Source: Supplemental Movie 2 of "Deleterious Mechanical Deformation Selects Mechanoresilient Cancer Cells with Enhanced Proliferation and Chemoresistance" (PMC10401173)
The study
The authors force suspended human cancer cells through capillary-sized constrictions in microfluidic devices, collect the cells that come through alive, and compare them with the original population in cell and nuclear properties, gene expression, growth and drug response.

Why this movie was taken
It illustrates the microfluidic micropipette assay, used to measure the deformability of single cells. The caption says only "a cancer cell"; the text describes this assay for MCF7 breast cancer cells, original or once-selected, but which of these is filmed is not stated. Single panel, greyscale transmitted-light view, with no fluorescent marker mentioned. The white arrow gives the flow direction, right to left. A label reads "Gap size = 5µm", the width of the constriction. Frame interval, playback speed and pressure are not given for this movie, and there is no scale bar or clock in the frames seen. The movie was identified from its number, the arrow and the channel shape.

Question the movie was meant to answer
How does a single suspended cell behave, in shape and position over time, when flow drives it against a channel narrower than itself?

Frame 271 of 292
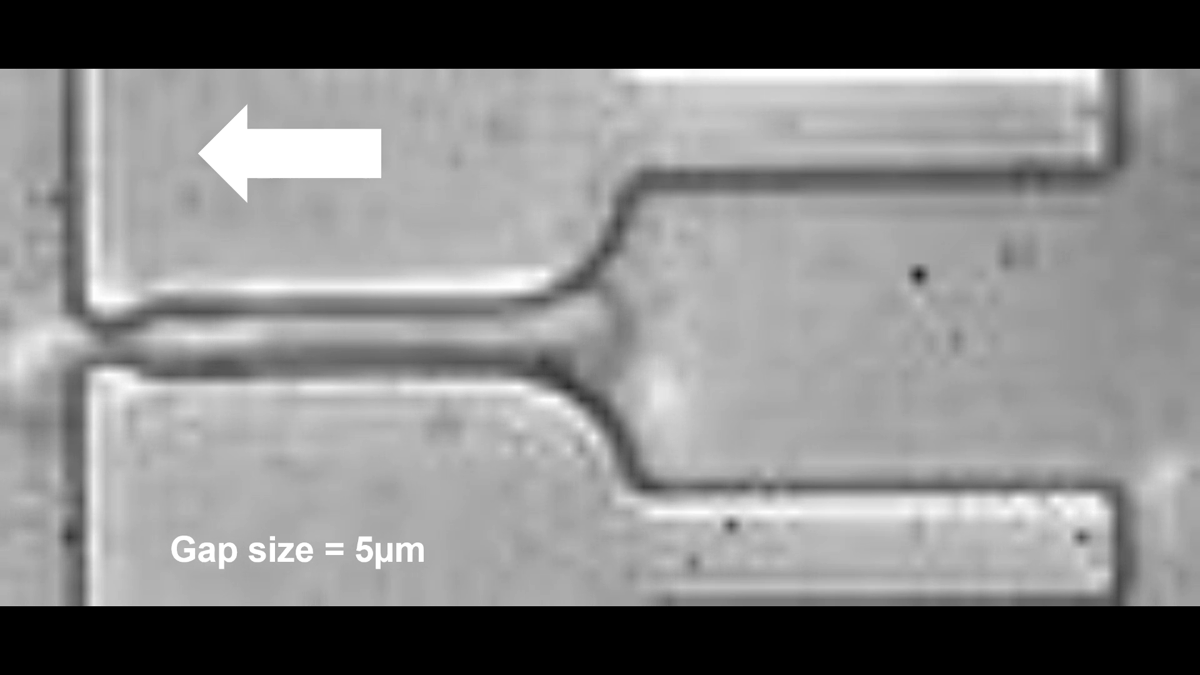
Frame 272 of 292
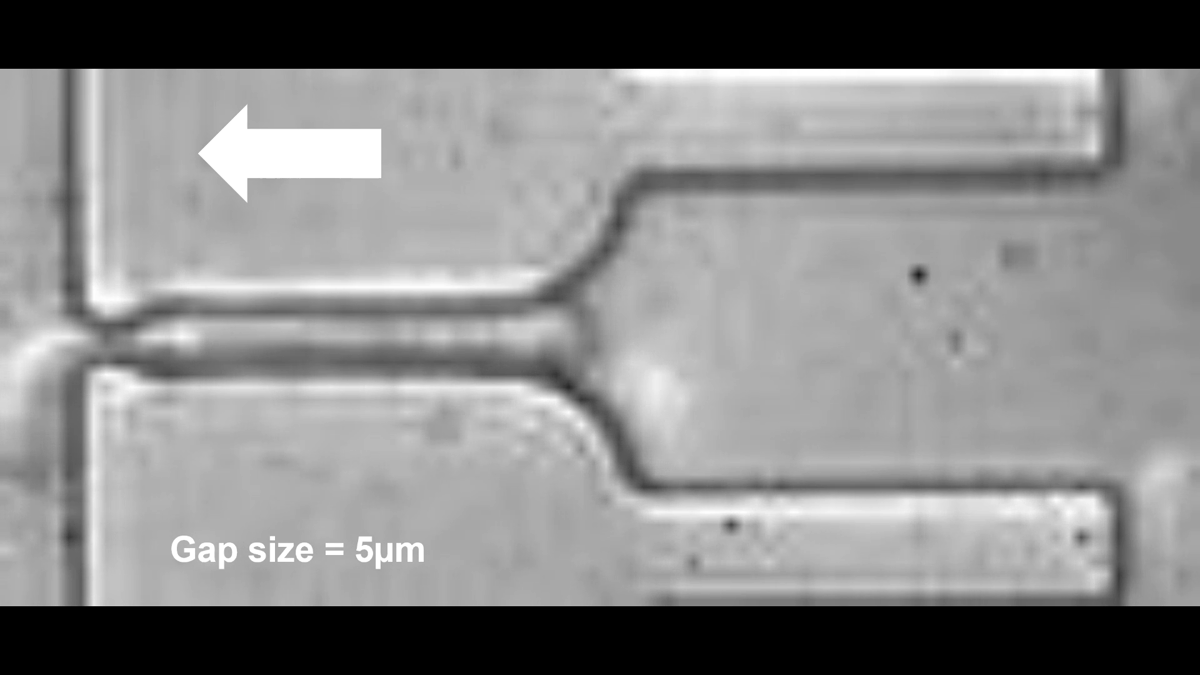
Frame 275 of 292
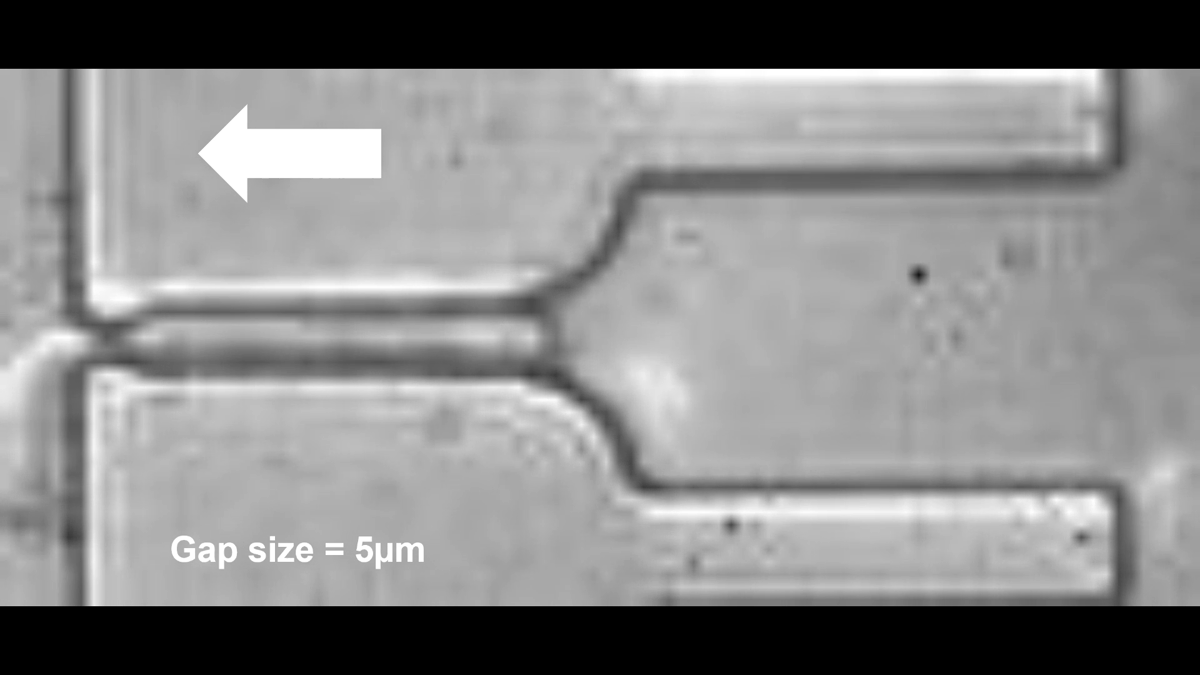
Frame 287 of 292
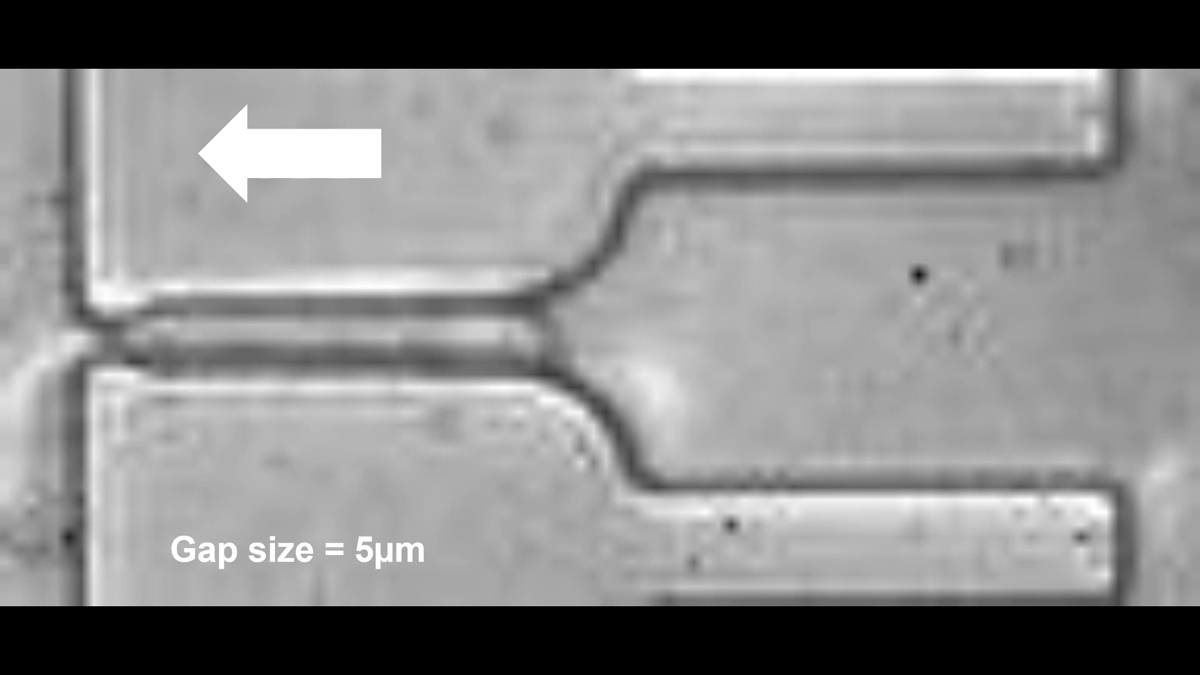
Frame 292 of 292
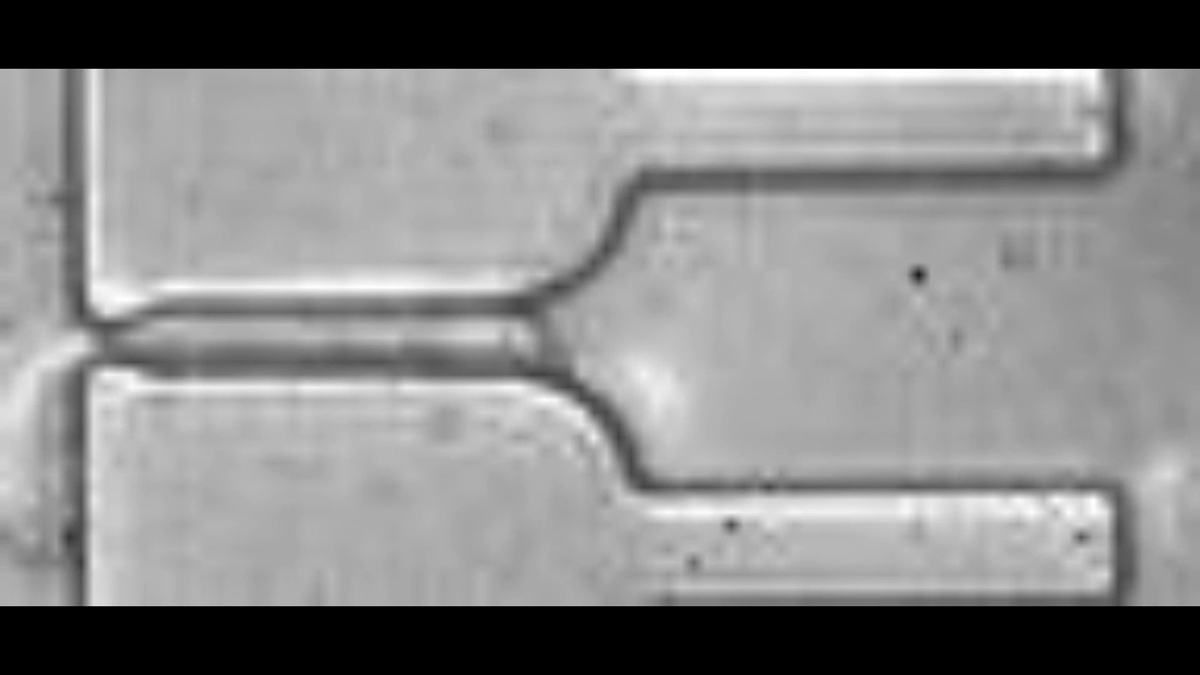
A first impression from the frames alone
The cell stops when its end shapes should help it leave. Seen: after the fastest step the rear slows by frame 275, settles by about frame 278 and only flickers to frame 292. The cell fills the channel with a broad lobe outside the neck and a channel-width rear. Known: for a body with uniform cortical tension, a narrow rear and a wide front create an internal pressure difference that pushes forward, so a simple liquid-drop picture predicts continued exit. Inference: something outside that picture holds it. Candidates are the nucleus or dense contents wedged at the neck, wall friction or adhesion over about eight channel widths, the lobe pressing on or sticking to the exit wall, a lost drive, or a front breach that vents pressure. The arrest is more puzzling than the release.

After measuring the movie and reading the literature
A second, narrower gap may stop the cell
In the one unlabelled cell filmed, the body inside a 5 µm channel stops soon after a fast entry while its outer lobe keeps stretching along the wall, plausibly because stiff contents such as the nucleus reach a narrower gap built into the channel's exit.

The decisive tests cannot be made on these files: this cell has no nuclear label, pressure is not recorded, and there is no channel without the exit neck. What follows concerns one unlabelled cell, with one labelled nucleus as support.

A suspended cell slips rapidly into a 5 µm channel at about frames 270-273 and its body then stops. The rear has no resolved drift afterwards, 0.09 +/- 0.15 pixels per frame. Independent tracking of the contents agrees: in six of six window and row combinations they rush 34-56 pixels per frame at 271-272, then shift by only +1 to -5 pixels in about eleven frames. Creep of that size is not excluded. The closing frames are not copies.

The whole cell does not stop. The edge of the lobe outside moves from 540 to 576 pixels after frame 275. Its visible area, however, stays near 12,000 pixels, so it is probably stretching or relaxing, and I do not claim that cytoplasm keeps passing.

The puzzle assumed a uniform channel. In fact the exit holds a second constriction, 35-36 against 63 pixels between walls; the supplement describes a 2 µm one in this micropipette. An internal texture boundary reaches the start of that neck as the body stops. I infer that stiff contents, perhaps the nucleus, lodge there.

Two results count against this reading. The leading tip of the cell also lingered at the neck, from about frame 182 to 271, so the neck can slow a cell without a nucleus. And the rear reaches the throat just when the boundary reaches the neck, so full entry itself, with a change in driving flow, could be the cause.

In the labelled film s007, a nucleus balloons beyond the same kind of neck while its tail slows and holds behind it, from 751 pixels at frame 73 to 852 at frame 166. In s006 the nucleus reaches the neck only as the film ends. Thus one of two labelled nuclei shows the hold, and three pillar films cannot test it.

The source uses this assay only for time to full entry, and its endpoint image looks like this stopped state. It shows nuclear rupture at the 2 µm end, but I found no account of the pause; Figs S3 and 2 add none. That a stiff nucleus limits cell deformation in channels is known. What remains as new is only the timing of one cell's stop, a largely expected result of device geometry.

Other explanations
Slow flow of cytoplasm/cortex through the neck, no nucleus needed (20%): for, the tip itself lingered at the neck for about 80 frames, and residual creep of a few px is allowed; against, the contents crossed at about 50 px/frame at 271-272.
Loss or bypass of drive once the cell is fully inside (20%): for, stop coincides with full entry, pressure is not logged, the lobe looks unfed; lobe stretching could be cross-flow or relaxation. Not excluded.
Wall friction or adhesion over about 37 µm (7%): against, the same contact slid fast just before; rapid re-adhesion is untested.
Lobe pressing or sticking on the exit wall (5%): its edge still moves, which argues against a fully stuck lobe only.
Front breach (3%): no collapse of lobe; labelled rupture in s002 looks different. No dye, untested.
Repeated frames: rejected. Slowed editing alone cannot make the body stop while the lobe edge moves.
Nuclear or dense-content jam at the neck is the main reading, about 45-50%.

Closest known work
Nearest opened: the source itself, PMC10401173 (passages): same channel, nucleus ruptured at its 2 µm end. Left over: only the timing of one unlabelled cell's stop relative to its lobe.
PMC10366299 (opened, passages): suspended cancer cell as a drop with a stiffer nucleus; nucleus limits deformation, and cited work finds it crucial for passage time. No end neck or arrest in the passages read.
PMC10786721 (opened, passages): entry times of MCF-7 and other breast cells at 8-12 µm constrictions; no end neck.
PMC11208511 (opened, passages): nuclear rupture in breast cells in 5 µm channels; notes that capillaries arrest tumour cells; no neck stall found.
Not opened, abstract openings only: PMC4567073 (nucleus as main limit in migration through gaps), PMC4778142 (two sequential constrictions). Closed-access papers were not searched.

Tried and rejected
Duplicate end frames: rejected. Whole-cell stop: rejected, lobe edge moves. My earlier view that cytoplasm keeps flowing into the lobe: withdrawn, visible lobe area is flat. My earlier view that cytoplasm passes the neck freely: narrowed, the leading tip lingered there. Minimum-based rear tracking jumped, replaced by threshold crossing. First lamin threshold on s006 failed, replaced. s007 tail unreliable at frames 57-65, excluded. Cross-correlation on rows 350-370 is weak in places (correlation 0.59-0.86) and gave scattered values of -9 and +10 px in one window. Pillar movies rejected as controls.

